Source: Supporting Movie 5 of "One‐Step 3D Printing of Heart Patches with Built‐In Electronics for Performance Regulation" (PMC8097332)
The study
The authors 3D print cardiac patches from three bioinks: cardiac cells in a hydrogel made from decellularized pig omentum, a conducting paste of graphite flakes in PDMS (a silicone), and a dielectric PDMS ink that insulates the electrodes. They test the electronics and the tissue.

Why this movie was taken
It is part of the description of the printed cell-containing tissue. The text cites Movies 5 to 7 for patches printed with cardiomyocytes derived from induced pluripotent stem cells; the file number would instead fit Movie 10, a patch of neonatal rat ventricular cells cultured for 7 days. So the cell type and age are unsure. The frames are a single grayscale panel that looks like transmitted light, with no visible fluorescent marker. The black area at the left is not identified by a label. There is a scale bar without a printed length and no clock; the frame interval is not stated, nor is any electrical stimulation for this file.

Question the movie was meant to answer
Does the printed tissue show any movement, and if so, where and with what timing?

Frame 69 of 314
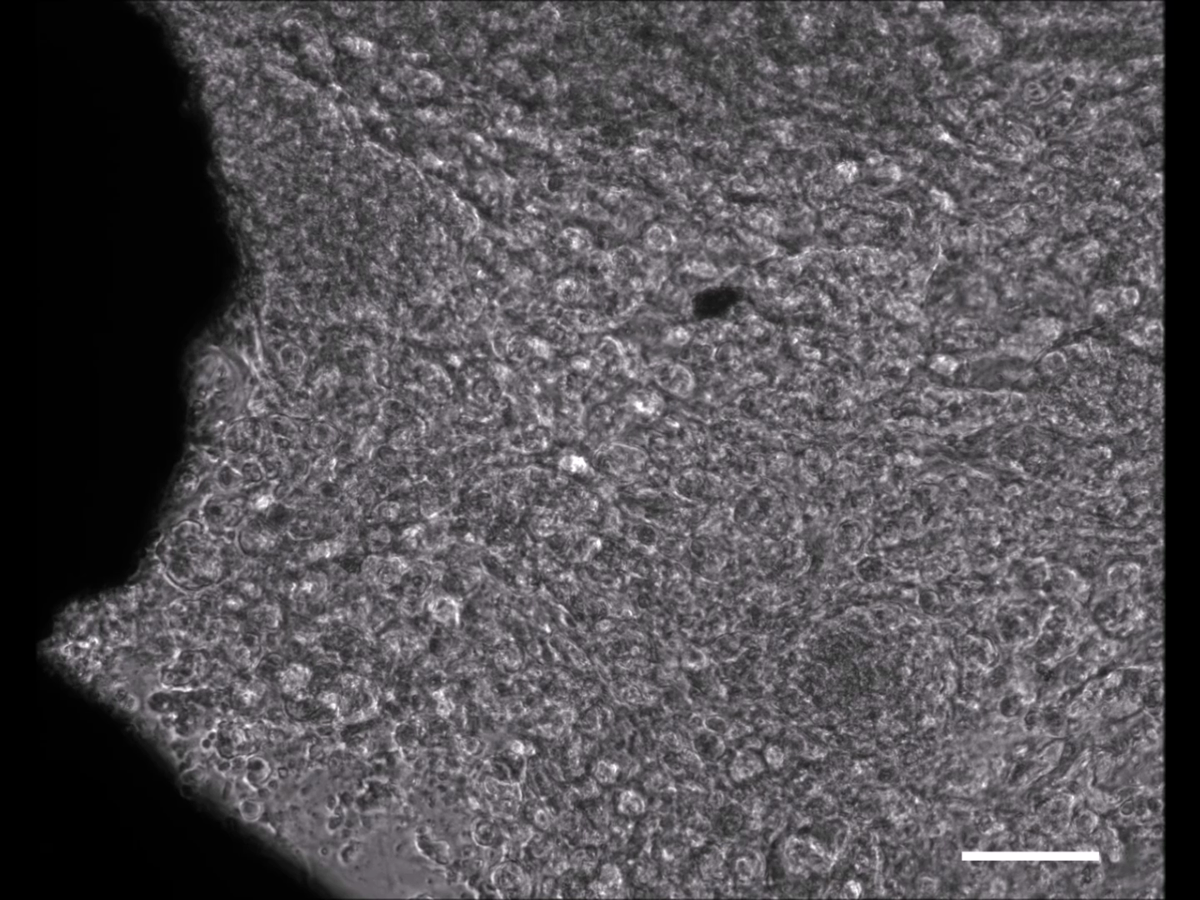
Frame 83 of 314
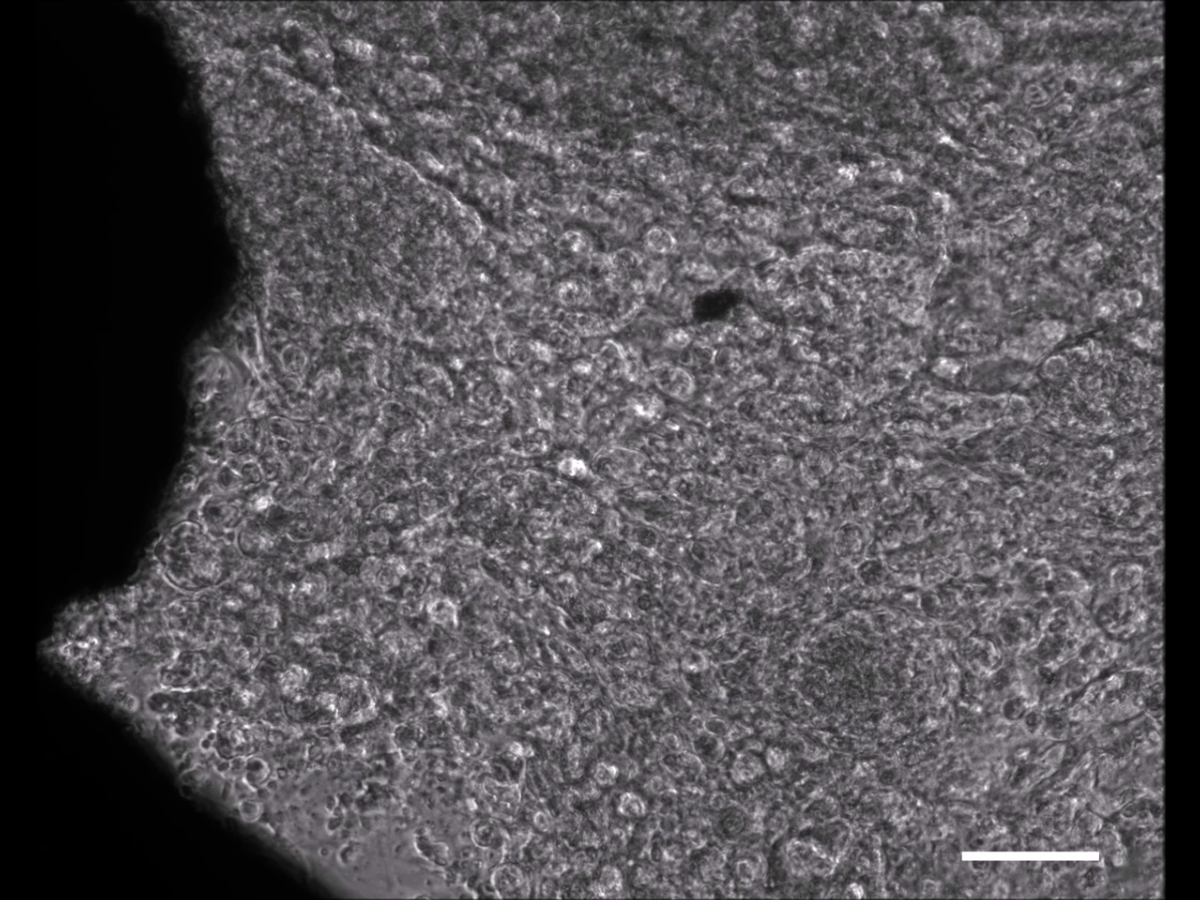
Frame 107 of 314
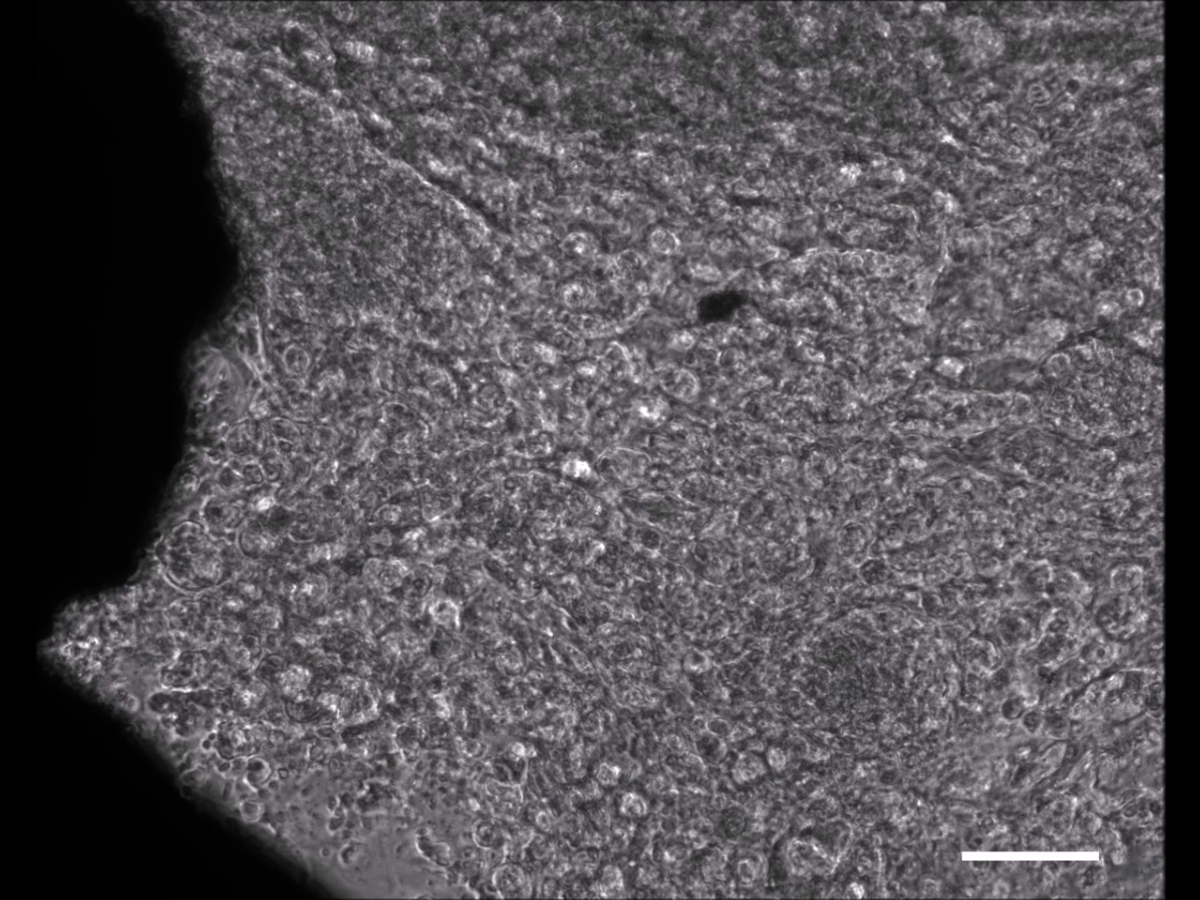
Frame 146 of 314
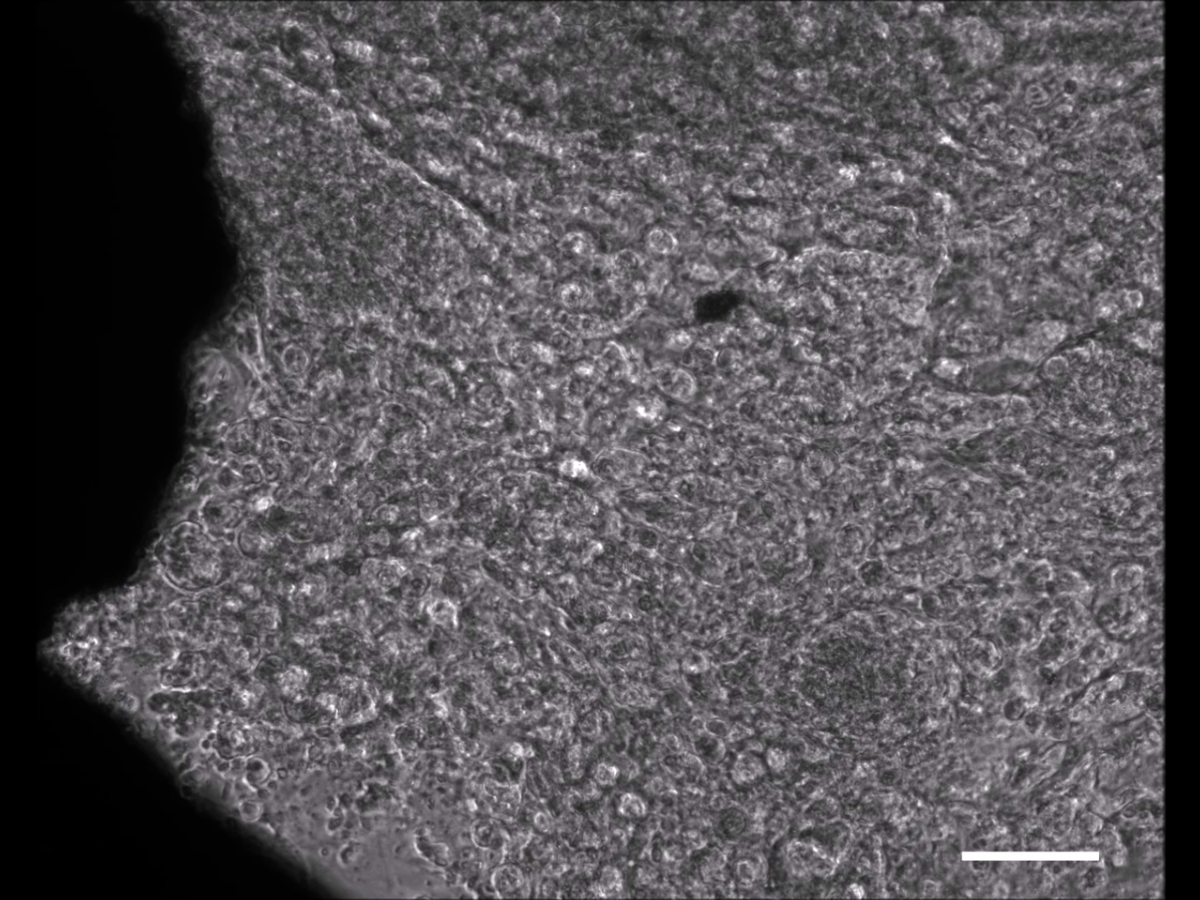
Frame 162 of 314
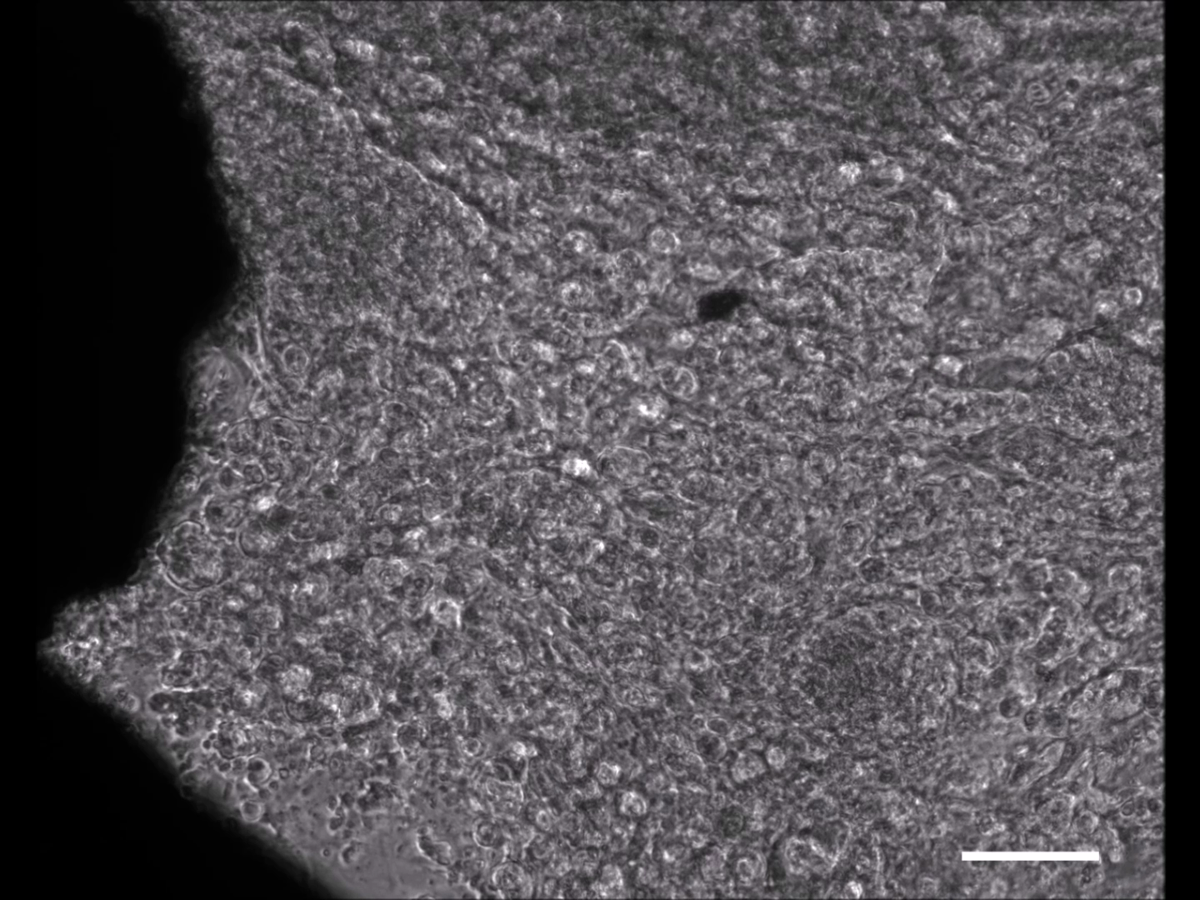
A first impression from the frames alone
The wedge is already relaxed for about twenty frames before the activation it misses. Seen: the wedge settles by about frames 88 and 188. At its usual delay, the skipped responses would have begun near frames 110 and 212. It therefore rests mechanically for roughly 22 frames, most of half a cycle, and still fails to respond. Known: in ordinary heart muscle, excitability usually recovers by late relaxation. Inference: a simply prolonged contraction in the wedge is an unlikely cause. A weak connection, recovery that outlasts relaxation, or a slower pacemaker locked at half the rate fits better. This narrows the explanations in the notes.

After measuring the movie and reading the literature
Skipping heart-tissue patch is nearly relaxed before skips
In one movie of a 3D-printed human heart-tissue patch, one corner contracts on every second beat only, and before each missed beat it has been about 90% relaxed for some 20 frames (a fifth of its own cycle), so a still-running contraction is probably not why it misses; whether its cells were electrically ready cannot be seen.

Voltage, calcium and local stimulation, the tests that would decide the cause, do not exist for this movie. What follows is mechanical.

The movie shows a printed patch of human iPSC-derived heart cells beside a black edge, probably an electrode (inference; cell type and scale bar). Most tissue beats about every 50 frames. A wedge at the upper left shortens on every second beat, about five frames after its neighbour, in 3 of 3 responses, and is otherwise only stretched.

The reader said the wedge has relaxed before the beat it misses. It has, nearly. It is within 10% of rest at frames 87, 191 and 292, and the missed responses were due near 109, 210 and 311: about 20 frames of near-rest in 3 of 3 cycles, a fifth of its own cycle. Shortening of 4-8% of peak remains, also seen by landmark tracking, and vanishes when the next beat stretches the wedge. The main tissue has a tail too, somewhat smaller (2-6% against 6-8%), and still fires next time. Slow late relaxation or gel creep could explain both; that is inference.

The reader's refuter was a small wedge contraction in the skipped beats. My first test was partly circular. A cleaner one, with the passive model fitted only before wedge onset, leaves 4-11% of a normal twitch, against 95-97% in true responses. A full or half twitch is excluded; a tenth is not.

So a contraction still running is unlikely. But rest in strain does not show that cells were excitable, and recovery can outlast relaxation where coupling is weak. The observation therefore removes only the weakest explanation. The steady delay and two-beat interval favour 2:1 capture across a poor junction, but three events cannot exclude a locked slower pacemaker, complete alternans needs calcium, and no direction of entry was found.

Sister movies are mixed. In Movie 7 one region follows its neighbour twice, misses once, and fires next ahead of it; calcium at the miss equals that before one answered beat and exceeds that before two others. Nearby regions there keep separate rhythms. The rat patch of Movie 10 never skips in 13 beats.

The paper mentions none of this; Figure S7c plots three asynchronous areas without comment. Delayed and intermittent responses across weak links are known from simulation, and sheets that relax fully yet alternate are known. This is a clean single case of ordinary 2:1 behaviour, of modest interest.

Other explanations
1. Slower wedge pacemaker, phase-locked or by chance near half rate: about 22%. For: in Movie 7 neighbouring regions run at 48 and 67 frames, so separate foci exist. Against: delay drifts by at most about 1 frame over two cycles. Three events cannot exclude true locking.
2. Prolonged wedge contraction or plateau still running at the missed beat: about 6%. Against: 90% relaxed 19-22 frames earlier, 3 of 3. For: 4-8% shortening persists, slightly larger than the main tissue's tail (6-8% against 2-6% at +18 frames). Mechanical data cannot exclude a long electrical plateau.
3. Activation on every beat with calcium or mechanical alternans: about 10%. For: hiPSC-CM alternans is known, and a 4-11% residual in skips is not excluded. Against: the small beat would be about a tenth or less. Only voltage or calcium would settle it.
4. Passive pulling, focus or duplicated frames: about 2%. Against: the wedge shortens while the main tissue releases, in two trackers, and is stretched in skips.

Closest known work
Nearest opened: PMC10891142 (passages): simulated myocytes joined only through fibroblasts respond with conductance-dependent delay, and with no, intermittent or 1:1 responses. Same: delayed and missed responses across a weak link. Differs: model, no mechanics, no rest-before-skip measurement.
PMC11666346 (passages): alternans in hiPSC-CM sheets whose tension and calcium return to baseline between beats, used to argue against incomplete recovery. Same: 'relaxed, yet the next beat fails' logic. Differs: a smaller beat rather than a local miss, isoproterenol.
PMC6548966 (passages): same laboratory's printed omentum patch, >10 cm/s with a short delay across a vessel. Differs: no block.
PMC6864514 (passages): pacemaker spheroids and source-sink mismatch. Differs: drive out of a node; no 2:1 entrance block in the passages read.
PMC4217357 and PMC10487143: listing only, not opened.
Left as new: a label-free timing, in one printed patch, of local relaxation relative to locally missed beats. 2:1 block itself is textbook.

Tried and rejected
The first script ran out of memory. Single-step block flow was replaced by dense iterative flow and areal strain. Strain clusters were noisy outside the wedge and main focus and were not used for timing. A visual onset gradient in the wedge failed a planar fit (R2 0.04-0.05). Longer main intervals after wedge responses (about 1 frame) are within sampling. The first subthreshold test (2-3%, up to 6% with shifts) was partly circular and is superseded by a check (4-11%). The statement that Movie 7 calcium at the miss was 'as low as' before answered beats was narrowed: equal to one, above two. That the wedge tail equals the main tissue's was narrowed: slightly larger. Ten searches found no paper with this measurement; they cover titles and abstracts only.

